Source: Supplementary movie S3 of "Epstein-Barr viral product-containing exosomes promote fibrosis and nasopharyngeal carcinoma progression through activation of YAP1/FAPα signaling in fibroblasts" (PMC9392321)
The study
The authors isolate primary human fibroblasts from nasopharyngeal biopsies, expose them to exosomes purified from the culture medium of nasopharyngeal carcinoma cells carrying Epstein-Barr virus (EBV), and test how the fibroblasts respond.

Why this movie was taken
It is one of three matched live recordings of fibroblasts given PBS (vehicle), exosomes from EBV-negative HK1 cells, or exosomes from EBV-positive HK1EBV cells; this is the HK1EBV exosome condition. The fibroblasts express LifeAct-RFP, which labels the actin cytoskeleton (red), overlaid on phase contrast (grey). Single panel. Phase-contrast and fluorescence images were taken together every 2 min at 37 °C and 5% CO2; the exosome dose given for these experiments is 10 µg/ml. No clock is printed, and the total duration and the time of the first frame relative to exosome addition are not stated. Scale bar 50 µm.

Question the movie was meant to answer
Do the shape and actin organisation of primary fibroblasts change over time in the presence of exosomes from EBV-positive cancer cells, and if so how?

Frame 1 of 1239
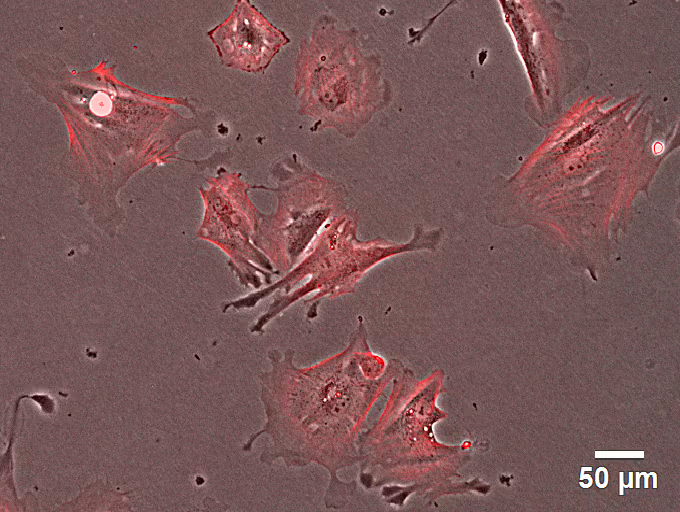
These primary nasopharyngeal fibroblasts are spread, adherent and mostly separate, and they already carry a contractile actin cytoskeleton. Fibroblasts normally crawl by polymerising branched actin in thin lamellipodia, gripping the substrate through integrin adhesions, and pulling with actomyosin stress fibres, with Rho-family GTPases setting the balance between protrusion and contraction. LifeAct-RFP reports mainly filamentous actin, though its brightness also depends on how much each cell expresses.

Several broad cells hold parallel stress fibres, and LifeAct lines their concave edges, where tensed actin cables probably span between adhesion sites. Thin, LifeAct-poor lamellae extend from some margins. One cell in the central cluster is drawn out into narrow processes, probably including trailing tails not yet released, while its neighbours are broad or polygonal. Shape and polarity therefore vary from cell to cell, and a single frame cannot show which way any of them is moving. A few rounded, refractile bodies could be dividing, detaching or dying cells.

The experiment asks whether exosomes from EBV-positive carcinoma cells, through surface receptors or delivered cargo, shift this balance. Because exosome addition is not timed, this frame may not be an untreated baseline, and attributing later changes to EBV-positive exosomes needs the matched PBS and HK1 recordings.

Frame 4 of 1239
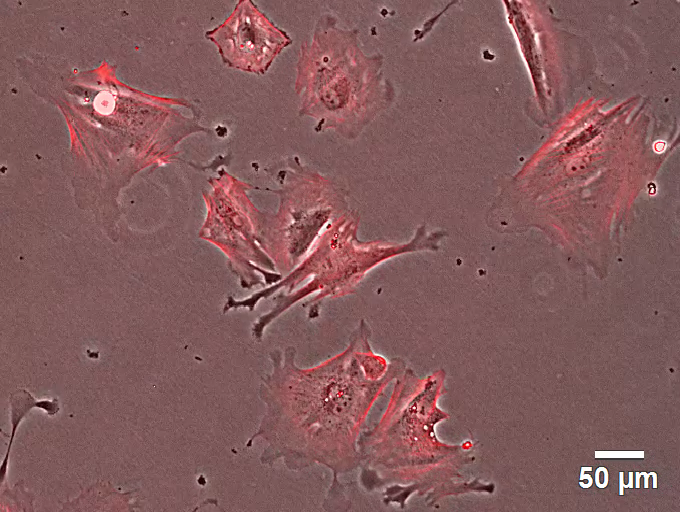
Over about 6 min, if each movie frame is one acquisition, the fibroblasts remodel their thin edges while their contractile core stays in place. The stress fibres and LifeAct-lined concave borders of the broad cells keep their arrangement. This fits the usual difference in turnover: branched lamellipodial actin is replaced within minutes or less, whereas adhesion-anchored bundles last longer.

In the central cluster, the smaller cell gathers its ragged rear processes into a denser, darker tail, and its bridge to the neighbouring cell thins to a beaded strand. Local contraction and partial adhesion release probably drive both. The neighbour also loses a dark fold at its upper margin, probably a ruffle that flattened or withdrew. Meanwhile, the slender cell at the lower left broadens at its bend into a small fan, suggesting new lamellipodial spreading.

Protrusion and retraction thus occur side by side, as in ordinary fibroblast crawling. No shared shift in shape or polarity, and no exosome effect, can be identified yet.

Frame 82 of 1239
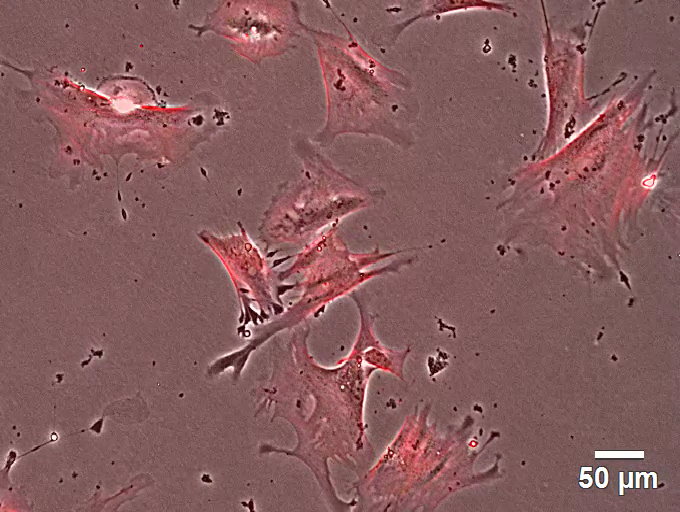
Over about 2.6 h, if each movie frame is one acquisition, the fibroblasts turn local edge activity into whole-cell reshaping. Traction against adhesions that fail at different times probably explains most of it. A rounded, refractile cell lying on the upper-left fibroblast stays round and deforms repeatedly for about 2.4 h, then spreads a thin, curved lamella beyond its neighbour's edge within about 20 min. It could be leaving mitosis or reattaching late; no second daughter is visible. Beneath it, the upper-left cell withdraws its lower lamella into beaded retraction strands, while LifeAct concentrates into a straight cable along its opposite border, probably bundled under tension.

The smaller cell of the central cluster draws out toward the upper-left cell, then its tip thins and recoils, leaving a fragment behind. The discoid cell near the top becomes triangular with concave, LifeAct-lined sides and a tail, so it has polarised. The narrow upper-right cell loses its pale side lamella and hangs from a thin upper strand, and the lower pair pulls apart. Shape change is widespread but not uniform, and no exosome-specific effect can be separated from ordinary motility without the controls.

The lower-left fan is now a pale sheet on a thin strand, so that "slender cell" was probably a long process or fragment.

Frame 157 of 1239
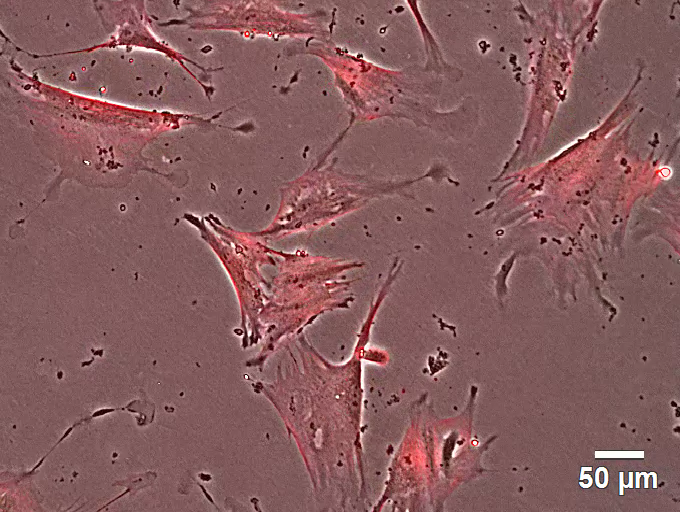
Over about 2.5 h, if each movie frame is one acquisition, the fibroblasts polarise further and part from neighbours, largely by withdrawing old attachments and extending narrow processes. The rounded cell that lay on the upper-left fibroblast finishes spreading: its refractile body flattens within about 20 min, its curved lamella advances from the cable-lined border, and it then moves off and becomes slender and multipolar. It was therefore a separate, viable cell regaining adhesion. Only one cell spreads, so a division just before the movie is possible but not shown.

The neighbour keeps its LifeAct-rich edge while a process beyond it advances, thins and regrows as a new fan, so protrusion outpaces stable adhesion. In the central cluster, the long lower-left tail retracts within about 1.5 h, probably by rear release and contraction. The cell above becomes spindle-like, its process touching the triangular cell and then stretching into a strand.

The lower-left strand now runs continuously to the corner cell, supporting a process rather than a fragment. Elongation is commoner but not uniform, and exosome dependence remains untested here.

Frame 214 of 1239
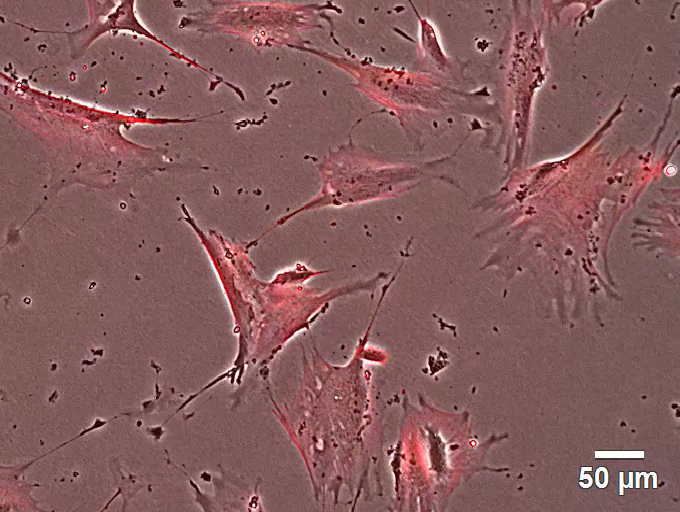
Over about 1.9 h, if each movie frame is one acquisition, the fibroblasts shed contacts and consolidate broad edges into fewer, longer processes. The spindle-like cell above the central cluster moves away from it, drawing its attachment into a LifeAct-rich tail that thins to a strand, so actomyosin is probably pulling on a slowly releasing rear. Its link to the triangular cell bows into a thin thread, suggesting lost tension.

Within the cluster, a gap widens beneath a taut bridge that parts within about 20 min; the freed margin gathers into a dense, refractile fold, and the multi-pronged edge narrows to one arm. The opposite end meanwhile sends out a small lamella that lengthens toward the lower-left cell's strand, then thins, so protrusion continues alongside retraction.

The triangular cell becomes a tailed spindle, while the upper-left cell abandons a process tip as a fragment. Broad, fibre-rich neighbours persist, so the response remains heterogeneous and cannot be assigned to exosomes from this recording.

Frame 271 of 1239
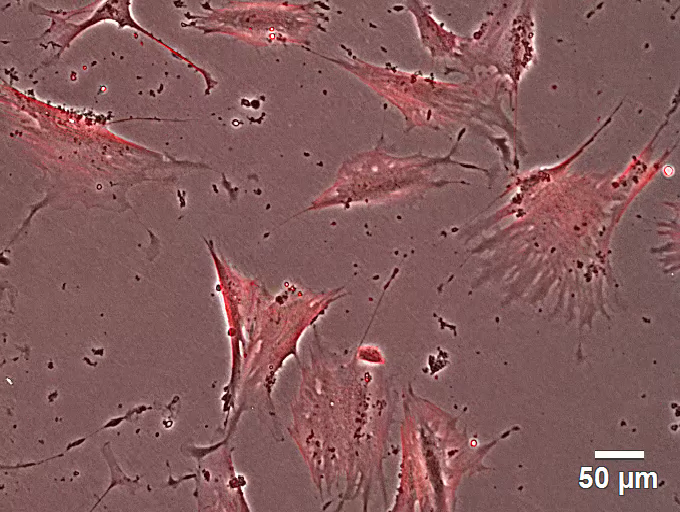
Over about 1.9 h, if each movie frame is one acquisition, the fibroblasts exchange old processes for new protrusions, so the earlier trend toward fewer, longer processes is not sustained. The spindle-like cell above the central cluster recoils its LifeAct-rich tail into its body while its opposite end branches, consistent with rear release during migration. The broad lower cell's tapered arm collapses to a bare strand, and lamella then fills the concavity beside it, perhaps because local tension has fallen.

In the central cluster, the long arm shortens as the dense upper fold flattens, and a new LifeAct-poor process grows from the lower end, reaching a fibroblast arriving from below. The upper-left cell similarly reorients its cable-lined edge as one pointed arm thins and lamella advances beneath it.

The small upper cell and its narrow neighbour spread into contact, while the right-hand cell fans into ribbed fingers, probably protrusions between radial adhesions. Exosome dependence remains unresolved.

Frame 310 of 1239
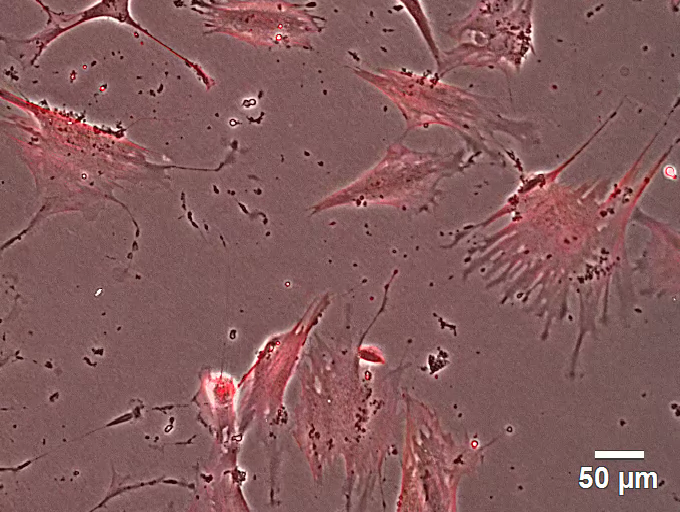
Over about 1.3 h, if each movie frame is one acquisition, the central cluster comes apart, resolving into two fibroblasts, one of which then recoils. They first peel apart from the top down as the lamella between them withdraws, leaving the left cell as a LifeAct-rich spindle whose upper end frays into thin strands. That anchorage then fails within about 12 min: the cell shortens toward its lower end and becomes compact and refractile, still ringed by thin lamella and trailing a fine retraction fibre. Slow stretching followed by fast recoil suggests actomyosin tension overcoming weakening adhesions. Mitotic rounding or death is possible, and the brighter LifeAct partly reflects a thicker cell. Its neighbour narrows as its left margin withdraws.

The right-hand cell deepens the clefts between its fingers and lengthens one, so its lamella probably withdraws between retained adhesions while some tips advance. Of the pair near the top edge, the narrow cell loses its lower tail while the small one draws out into a slender taper. Elsewhere broad cells persist, so exosome dependence remains unresolved.

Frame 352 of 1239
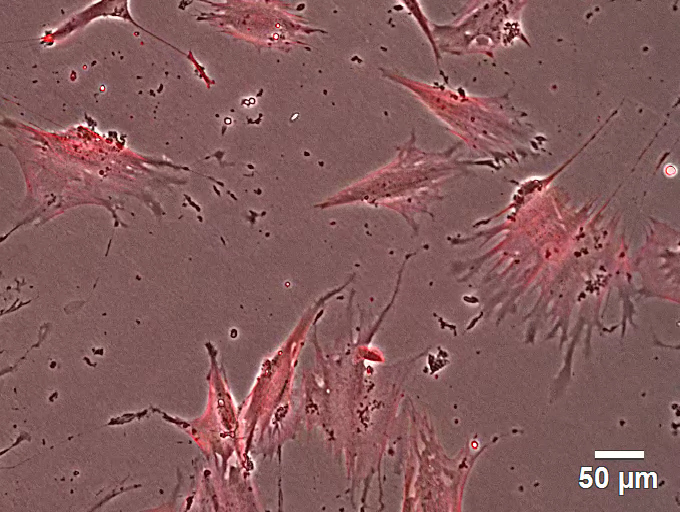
The recoiled fibroblast in the former central cluster recovers over about 1.4 h, if each movie frame is one acquisition. It spreads an oval lamella within about 14 min, sends out several spikes, then keeps mainly one upper and one side process, with LifeAct-lined concave borders between them. A single cell respreading argues against the death or mitotic rounding I left open, and supports release of tension followed by renewed adhesion. Its spindle-like neighbour meanwhile extends a thin upper process in the second half.

Other cells release old anchorages. The right-hand cell draws two long upper arms down to beaded retraction fibres while its lower fingers spread into fuller lamella. The upper-left cell's cable-lined arm recoils within about 14 min, and LifeAct gathers near the cell body, probably in contracted bundles. The small multipolar cell above it, which was rounded at the start, pulls in its branched end. Its lower arm has drained to a bare strand that still ends in a LifeAct-rich tip on the substrate, so adhesion there outlasts the arm.

Retraction here is therefore reversible and often coupled to respreading; exosome dependence remains unresolved.

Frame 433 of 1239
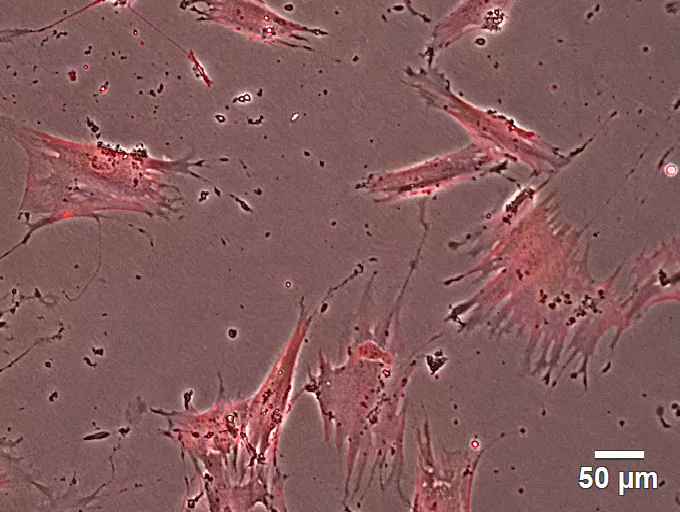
Over about 2.7 h, if each movie frame is one acquisition, three fibroblasts beside the right-hand cell come together and narrow while touching, and the spindle-like cell of the former central cluster exchanges one neighbour for another. The middle cell reaches toward its upper neighbour and withdraws its far tip gradually, then loses its broad lower prong within about 28 min. It ends as a narrow spindle with a LifeAct-rich lower border, so rear retraction probably shifts its mass toward the contact rather than away. The upper neighbour's tapered tail re-branches, while its lower end extends along the right-hand cell's former arm, possibly using that strand as an adhesive track.

The right-hand cell first withdraws lamella into a deep concavity, then regrows a serrated upper margin as its dense, refractile edge flattens. Below, the recoiled cell broadens, drops its side arm and closes the cleft between itself and the spindle-like cell, whereas a gap widens between the spindle-like cell and the broad lower cell. A dense, refractile LifeAct-rich body on that broad cell's upper margin flattens into a patch; it may be a contracted fold or a small overlapping cell.

Shapes still diverge, and exosome dependence remains untested here.

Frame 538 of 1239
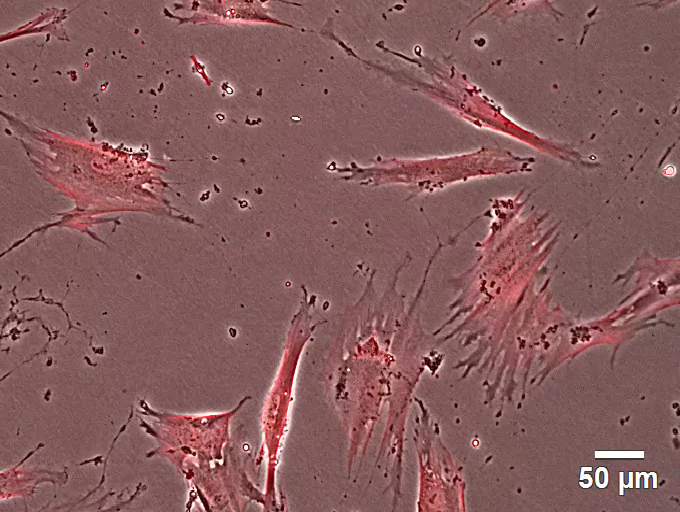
Over about 3.5 h, if each movie frame is one acquisition, the fibroblasts release contacts with neighbours while several stay or become elongated. The spindle-like cell near the former central cluster first extends its tip along the beaded strand, then withdraws it as its link to the recoiled cell, now its broad left neighbour, thins and parts. It ends as a LifeAct-rich spindle; the neighbour keeps a concave, LifeAct-lined border, and its freed corner becomes a small spike. Tension across the junction probably helped separate them.

The upper pair also separates, late: the middle cell re-extends its far tip, while its neighbour reaches the top cell and draws its lower end into a LifeAct-rich taper.

Broader cells remodel locally. The broad lower cell, beyond the spindle, collapses its left prongs into a dense edge, then spreads lamella beyond it, while the upper-left cell replaces its smooth concave side with serrated lamella. Above it, the small multipolar cell's strand disappears within about 1.2 h, leaving its LifeAct-rich tip on the substrate as a separate fragment. Broad and slender cells coexist, and exosome dependence remains untested here.

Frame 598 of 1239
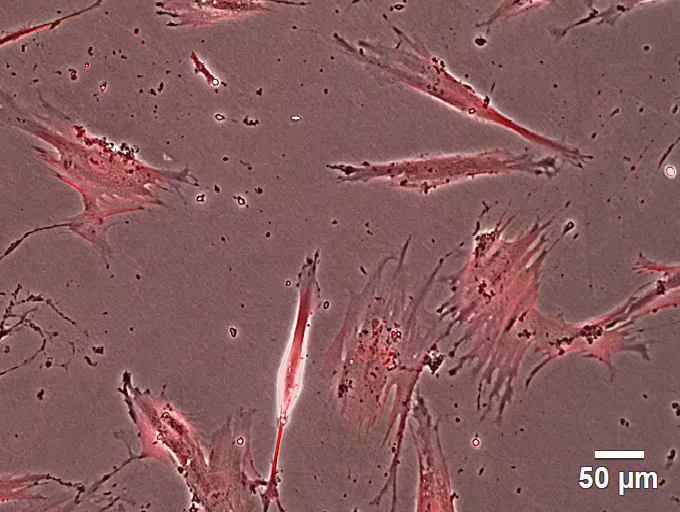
Over about 2 h, if each movie frame is one acquisition, the spindle-like fibroblast near the former central cluster becomes a clearly polarised migrating cell. Its body advances upward while its rear is drawn into a long, LifeAct-rich cord, consistent with contraction against an adhesion that has not yet released. A narrow process probes ahead, then shortens and widens, and the body grows more refractile, so it is probably thicker.

Its broad left neighbour holds a tense concave border until the corner spike fails and recoils within about 20 min; the cell rounds up, then elongates the opposite way. This is the same cell that recoiled and respread earlier, so it repeats the cycle. Lamella beside it spreads into the vacated space.

The middle cell renews contact with its upper neighbour's tail as its tip advances, so that separation was temporary. The broad lower cell disperses its LifeAct-rich central patch and shortens several lower prongs, while the right-hand cell narrows at its waist.

Polarisation is marked in some cells, but broad forms persist and exosome dependence remains untested here.

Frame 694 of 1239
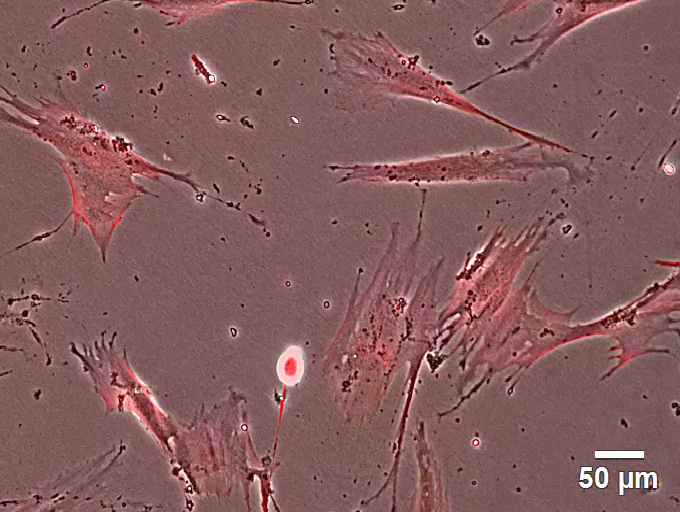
Over about 3.2 h, if each movie frame is one acquisition, the spindle-like fibroblast does not sustain its polarised migration: its leading process advances while its body stays put, then it collapses. The process thins as it lengthens, reaching the middle cell's tip by about 1.6 h. Within the next 32 min it lets go and recoils into a bulb, which the rounded, refractile body gradually absorbs. LifeAct outlines the bulb, consistent with cortical actin, while the brighter centre partly reflects cell thickness. The rear cord remains attached, so release is one-sided.

Tension overcoming a weak front adhesion, or contact-triggered retraction, could explain this; mitotic rounding is also plausible, and early detachment or death remains possible. No division is visible.

Its former left neighbour fans out finger-like protrusions on the far side and loses its lower-left tether late, continuing its reversed elongation. The upper-left cell spreads a triangular lamella between LifeAct-lined borders, and the broad lower cell grows a long upper process. Spreading and collapse thus still coexist, and exosome dependence remains untested here.

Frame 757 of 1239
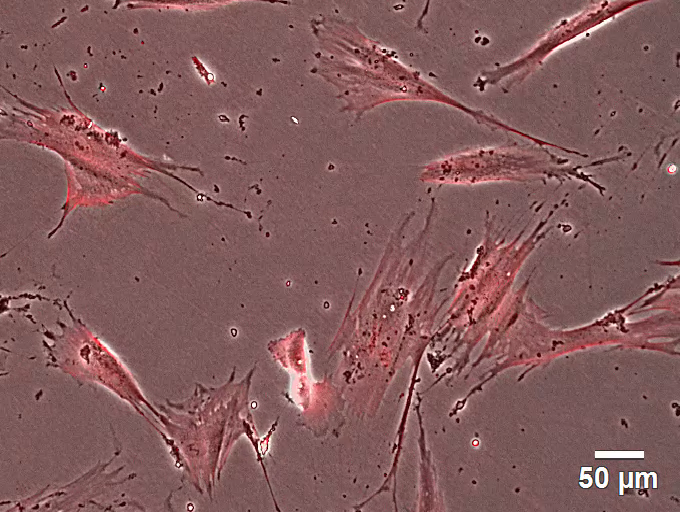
The spindle-like fibroblast's collapse was mitotic rounding, settling the alternatives I left open: it divides within about 2.1 h, if each movie frame is one acquisition. The refractile sphere pinches at its middle by about 42 min and forms two lobes about 6 min later, consistent with cytokinesis by an actomyosin ring, though LifeAct does not resolve one here. The daughters separate along the rear cord's axis; in other cells, such retraction fibres guide spindle position and carry a memory of interphase shape (PMC7614879). Both stay round until about 84 min, then spread lamella within about 24 min as the cord is lost. They extend in opposite directions but remain joined by a refractile region, so final abscission is unconfirmed.

The middle cell's far arm thins to a LifeAct-rich tip, then recoils roughly 80 µm within about 24 min while its opposite end branches, probably rear release. The former left neighbour elongates into a taper. Exosome dependence remains untested here, and a normal division also causes transient rounding.

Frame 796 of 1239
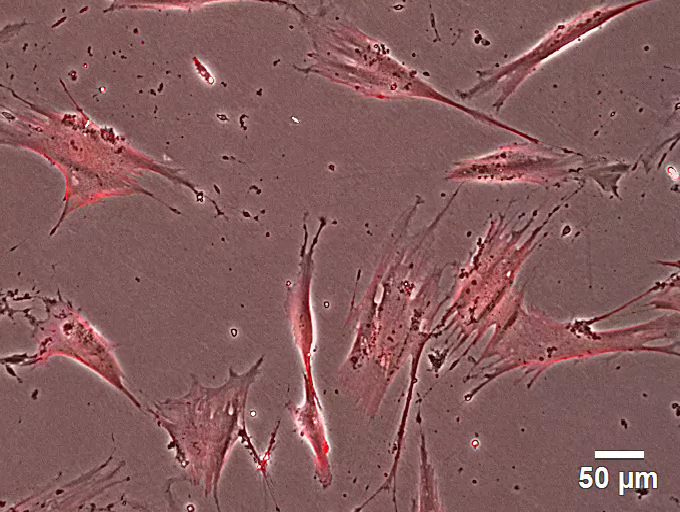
The two daughter cells rebuild an elongated, migratory shape soon after division: over about 1.3 h, if each movie frame is one acquisition, they turn their broad early lamellae into opposed spindles. The upper daughter narrows within about 26 min, then drives a slender process roughly 100 µm upward, ending in a forked tip. The lower daughter withdraws its fan from beside the broad lower cell and extends the opposite way, with LifeAct concentrated at its far tip. The refractile region between them drains into a thin, LifeAct-rich strand, consistent with opposing traction pulling out the intercellular bridge. They still appear joined, so abscission remains unconfirmed.

The middle cell draws in its blunt end while its branched end spreads into a small fan, suggesting net movement that way. The lower-left tapered cell broadens its far end as its link to the neighbouring cell thins. The broad lower cell's sheet opens into slits, probably local lamella withdrawal between adhesions. Elongation here follows division, so exosome dependence remains untested.

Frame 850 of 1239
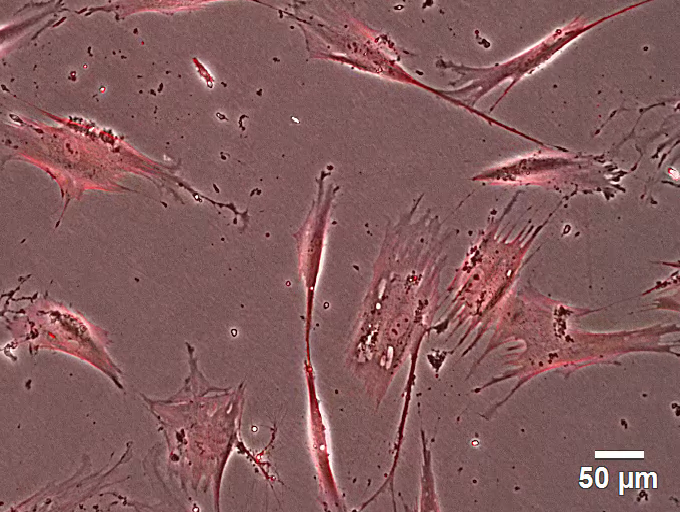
The two daughter cells keep migrating apart, stretching the LifeAct-rich link between them over about 1.8 h, if each movie frame is one acquisition. The upper daughter's forked process first shortens, then its body and tip advance together. The lower daughter draws in its side lamella within about 54 min and becomes a slender spindle pointing the opposite way. Traction at both leading ends, with the link acting as a shared tail, probably explains this symmetry. No break is visible about 4.5 h after furrowing, so abscission remains unconfirmed.

The lower-left tapered cell detaches from its broad neighbour within about 18 min. That neighbour then loses one corner process while a new one grows from its upper margin to roughly 45 µm. The upper-left cell likewise shortens its lower prong as its side process advances.

The middle cell's fan collapses within about 36 min, though its opposite end keeps withdrawing, so its migration continues without a lasting broad front. Narrow and broad forms still coexist, leaving exosome dependence untested here.

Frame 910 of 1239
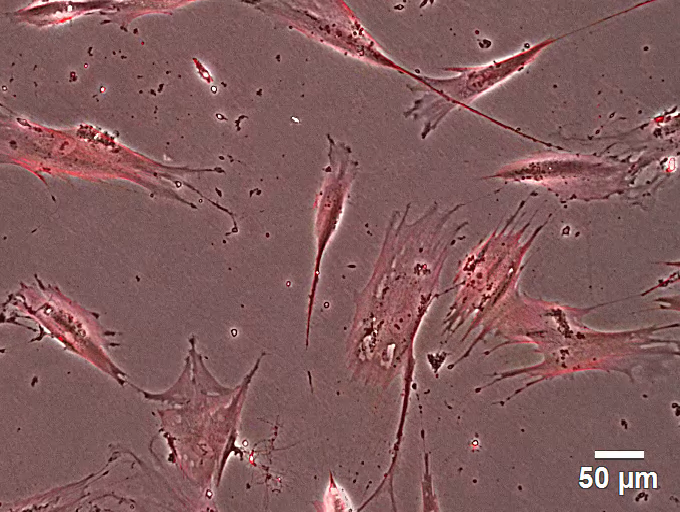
The two daughter cells finally separate and become independent migrating fibroblasts over about 2 h, if each movie frame is one acquisition. A gap opens in their link within about 40 min, roughly 5 h after furrowing. This could be completed abscission or mechanical rupture of an already severed tail. The upper daughter's LifeAct-rich tail does not snap back: its tip stays nearly fixed as the body advances about 45 µm, so substrate adhesions probably carry much of the load. The lower daughter withdraws its rear to two fine strands, sheds a fragment and becomes compact and refractile while leaving view.

The lower-left tapered cell regains contact with its broad neighbour, so that detachment was temporary. The neighbour becomes star-shaped with concave borders as its side process collapses to thin fibres. The upper-left cell retracts its lower prong and streamlines. A fibroblast that came in from the upper right spreads a fan beneath the long tail of the middle cell's upper neighbour, now the top cell, while its own opposite arm thins, suggesting rear release. Exosome dependence remains untested here.

